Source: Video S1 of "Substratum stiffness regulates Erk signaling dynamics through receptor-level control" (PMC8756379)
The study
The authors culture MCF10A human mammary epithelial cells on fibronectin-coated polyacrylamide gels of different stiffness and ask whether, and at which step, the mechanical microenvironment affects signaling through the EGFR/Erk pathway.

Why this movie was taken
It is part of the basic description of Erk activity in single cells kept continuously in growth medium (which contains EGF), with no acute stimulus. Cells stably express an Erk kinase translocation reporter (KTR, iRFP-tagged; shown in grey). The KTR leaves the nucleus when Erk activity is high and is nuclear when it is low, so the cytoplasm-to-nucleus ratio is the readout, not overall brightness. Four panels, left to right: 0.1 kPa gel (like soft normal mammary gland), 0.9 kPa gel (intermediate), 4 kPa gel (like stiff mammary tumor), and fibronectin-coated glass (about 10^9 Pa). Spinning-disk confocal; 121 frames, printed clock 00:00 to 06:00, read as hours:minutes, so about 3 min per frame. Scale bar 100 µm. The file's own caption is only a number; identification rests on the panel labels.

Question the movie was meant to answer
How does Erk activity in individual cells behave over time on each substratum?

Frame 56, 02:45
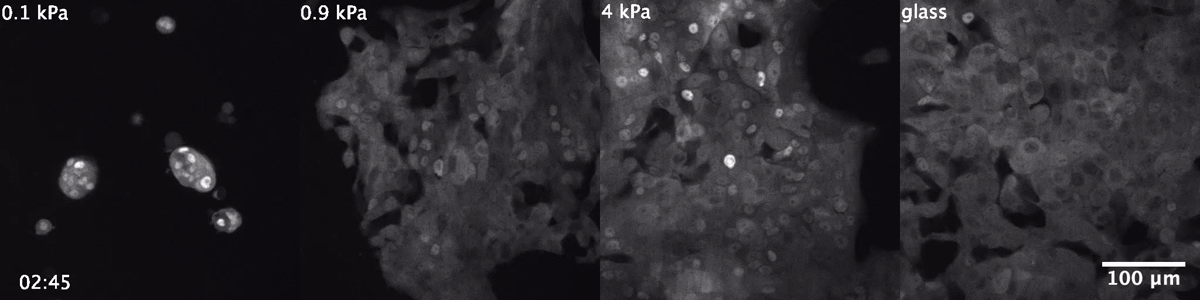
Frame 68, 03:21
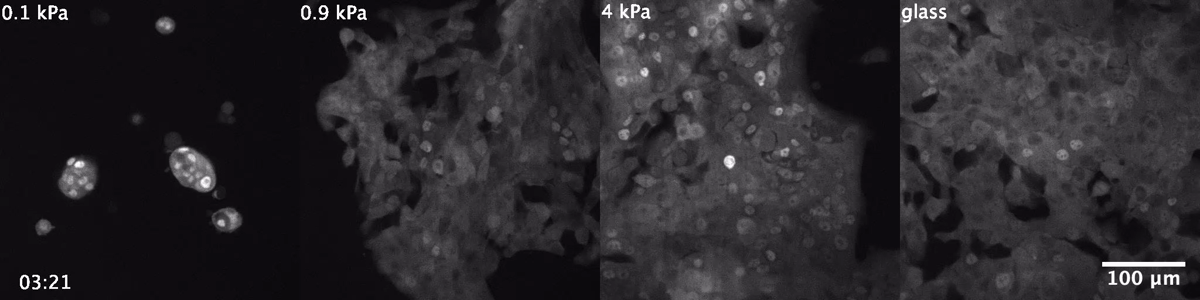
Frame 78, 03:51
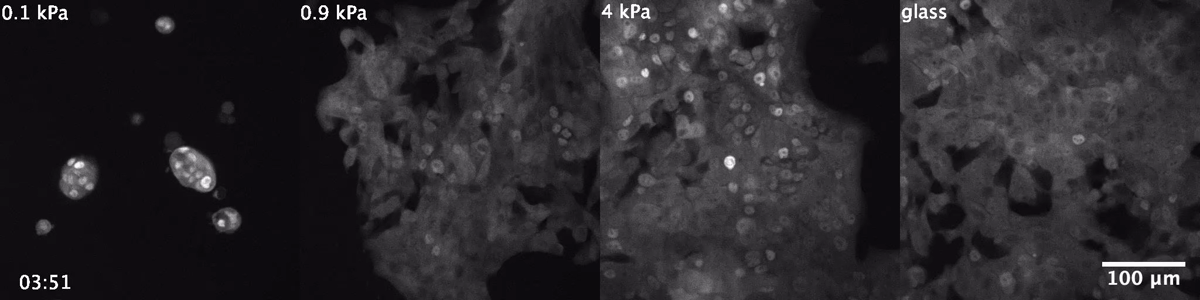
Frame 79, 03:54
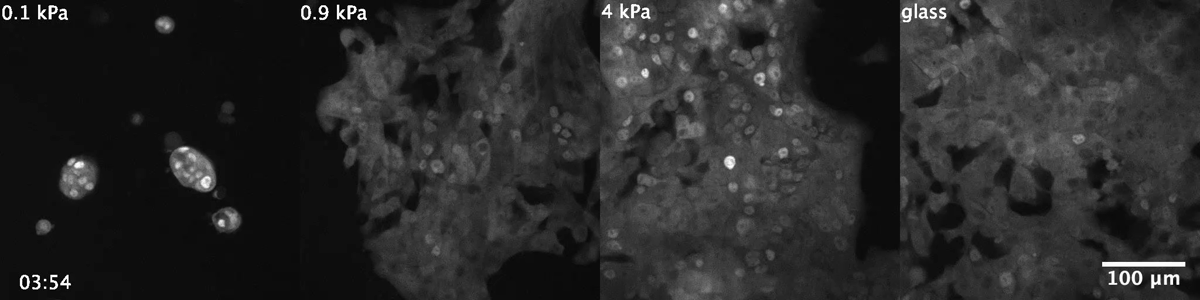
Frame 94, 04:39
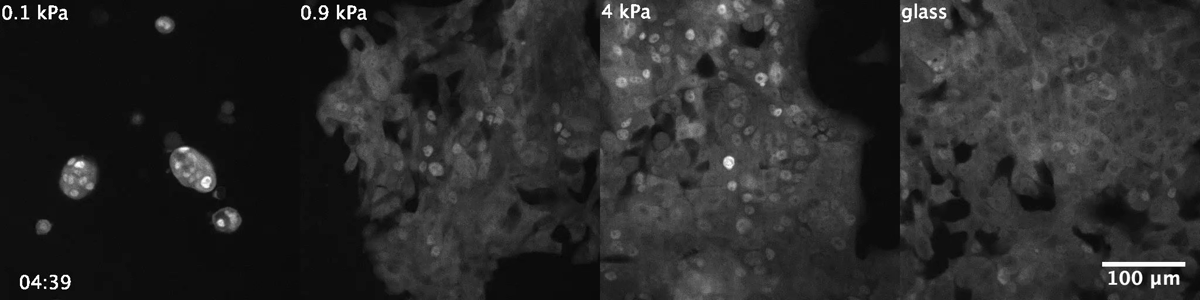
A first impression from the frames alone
Erk falls together in a group of neighbours, then recovers cell by cell, and dips again in the same place. Seen: four close nuclei are KTR-rich around 03:03-03:15 while a cell right beside them excludes KTR. One loses its signal by 03:18, others by about 03:50, and the last by 04:21; nearby nuclei fill again around 04:18-04:30. Inference: a shared cue may start the fall while each cell's own feedback sets recovery. Withdrawal of a local ligand, tension change at the gap or shared ancestry are candidates. A coordinated fall differs from the spreading Erk activation usually described in epithelia.

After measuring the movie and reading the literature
Neighbouring Erk dips: chance not ruled out
In one group of four neighbouring breast cells on glass, three lose Erk activity within nine minutes of each other, but Erk dips are so common in this layer that one such group cannot be told from coincidence.

What cannot be decided comes first. This is one group in one panel of one movie; whether the cells were told to fall together was not settled by the spatial tests, and no experiment here bears on the cause. The one comparable other movie has too few events.

What is seen is clear. In the glass panel, four neighbouring nuclei fill with reporter about three hours in, meaning Erk activity falls. Three of the four reach half of their change at 2:53, 2:55 and 3:02, the fourth at 3:15. Both adjacent nuclei that were measured, one in a cell touching the group, keep the reporter out. Cytoplasmic signal barely changes, the field does not drift, and two nuclei pass from dark through invisible to bright, so focus is an unlikely cause.

The first reader's account needs correcting. The third cell had been in a low-Erk state since early in the movie, peaked at 2:06, mostly recovered by 2:45 and then dipped again. Recovery is not simply one cell at a time: three of four begin it between 3:18 and 3:26, and only the fourth lags, to 4:14. At most two of the four dip again later, one of them followed with less certainty.

Do neighbours fall together more than they should? About 107 falls were detected on glass, and the detector finds all four of these. With event times shuffled among positions, a largest cluster as big as this group appears in 25% of shuffles within 25 pixels and 99% within 60 pixels. Against that reading, there are more close trios than expected at one-cell distance (13 events against 4.0, p=0.005; 6 against 1.2, p=0.018 at the next threshold, where the group itself has P=0.058). That excess is not significant at the two strictest thresholds, which however lose one or two of the four cells. It is absent at 4 kPa, though a cruder test gave a weak pair excess at 0.9 kPa. Many versions were tried without correction.

I therefore favour independent pulsing with coincidence, at about 65%, and leave about 30% for a real local coupling. Single-cell pulsing is what the source paper plots in Figure 1F, H and I, without positions. Known collective Erk behaviour in these cells is activation around dying or oncogenic cells. A shared fall has been imposed by raising cAMP, so a cue is possible. A nuclear marker, many fields and one preset shuffle test, with and without blocking ligand shedding or gap junctions, would settle it.

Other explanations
1. Real local coupling or a shared cue (ligand loss, tension, cAMP through junctions): about 30%. For: 3 of 4 half-rises and 3 of 4 half-falls within 9 min each, and the one-cell-distance excess. Against: excess lost at strict thresholds and absent at 4 kPa; a touching cell stays Erk-high; the falls begin at frames 56-59, before most of the cell retraction at frames 61-69; published responses around dying MCF10A cells are activation. Cause untested: no inhibitor, force or ligand measurement for this event.

2. Focus or height change: about 3%. Against: adjacent excluded nuclei keep their contrast; cytoplasm is flat; N1 and N2 pass from dark through equal to bright. One optical section, so not fully excluded.

3. Shared ancestry: about 2%. No division producing these cells was seen in the three hours before; not testable further.

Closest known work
Nearest: PMC8756379 (source, opened): same movie; per-cell pulsing, no positions. What is left as new is only the possible grouping of falls, which is unproven.

PMC11308913 (opened in part): ARCOS in starved MCF10A, apoptosis-triggered collective Erk activation, spatial shuffling test. Activation, not fall.

PMC7498266 (opened in part): MCF10A Erk KTR; pulses, and waves of activation around oncogenic or dying cells through ADAM17, AREG and EGFR. Opposite sign.

PMC9000136 (opened in part): light-raised cAMP moves Erk KTR into nuclei and reaches neighbours through gap junctions. A local shared fall, but imposed.

PMC8548211, PMC7395546, PMC6220176: search abstracts only.

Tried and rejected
Pairwise correlation of N/C change: near zero on glass; below 14 px measuring rings overlap, so that bin was not used. At 0.9 kPa it was 0.058 at 14-20 px.

First event test kept long tracks only and missed N2's dip; rerun with short tracks, then with stricter duplicate removal and four thresholds. A check on glass: R25 ±3, 22 against 15.0, p=0.052; R35 ±6, 64 against 51.4, p=0.041; rises R35 ±3, 36 against 25.5, p=0.022.

A uniform-field Poisson estimate expects 5.4 events with at least two partners within 35 px and ±3 frames, but only 1.6 within 25 px. It ignores uneven event density, so the shuffle is preferred.

A check's cluster of Erk rises at frames 87-89 (x 1087-1112; R25 p=0.001-0.003 at the stricter setting) sits on bright rounded fragments at a gap edge and leaves the top list once edges are excluded. Rejected.

A link to the enlarging gaps is not supported by timing, and was not tested by distance.

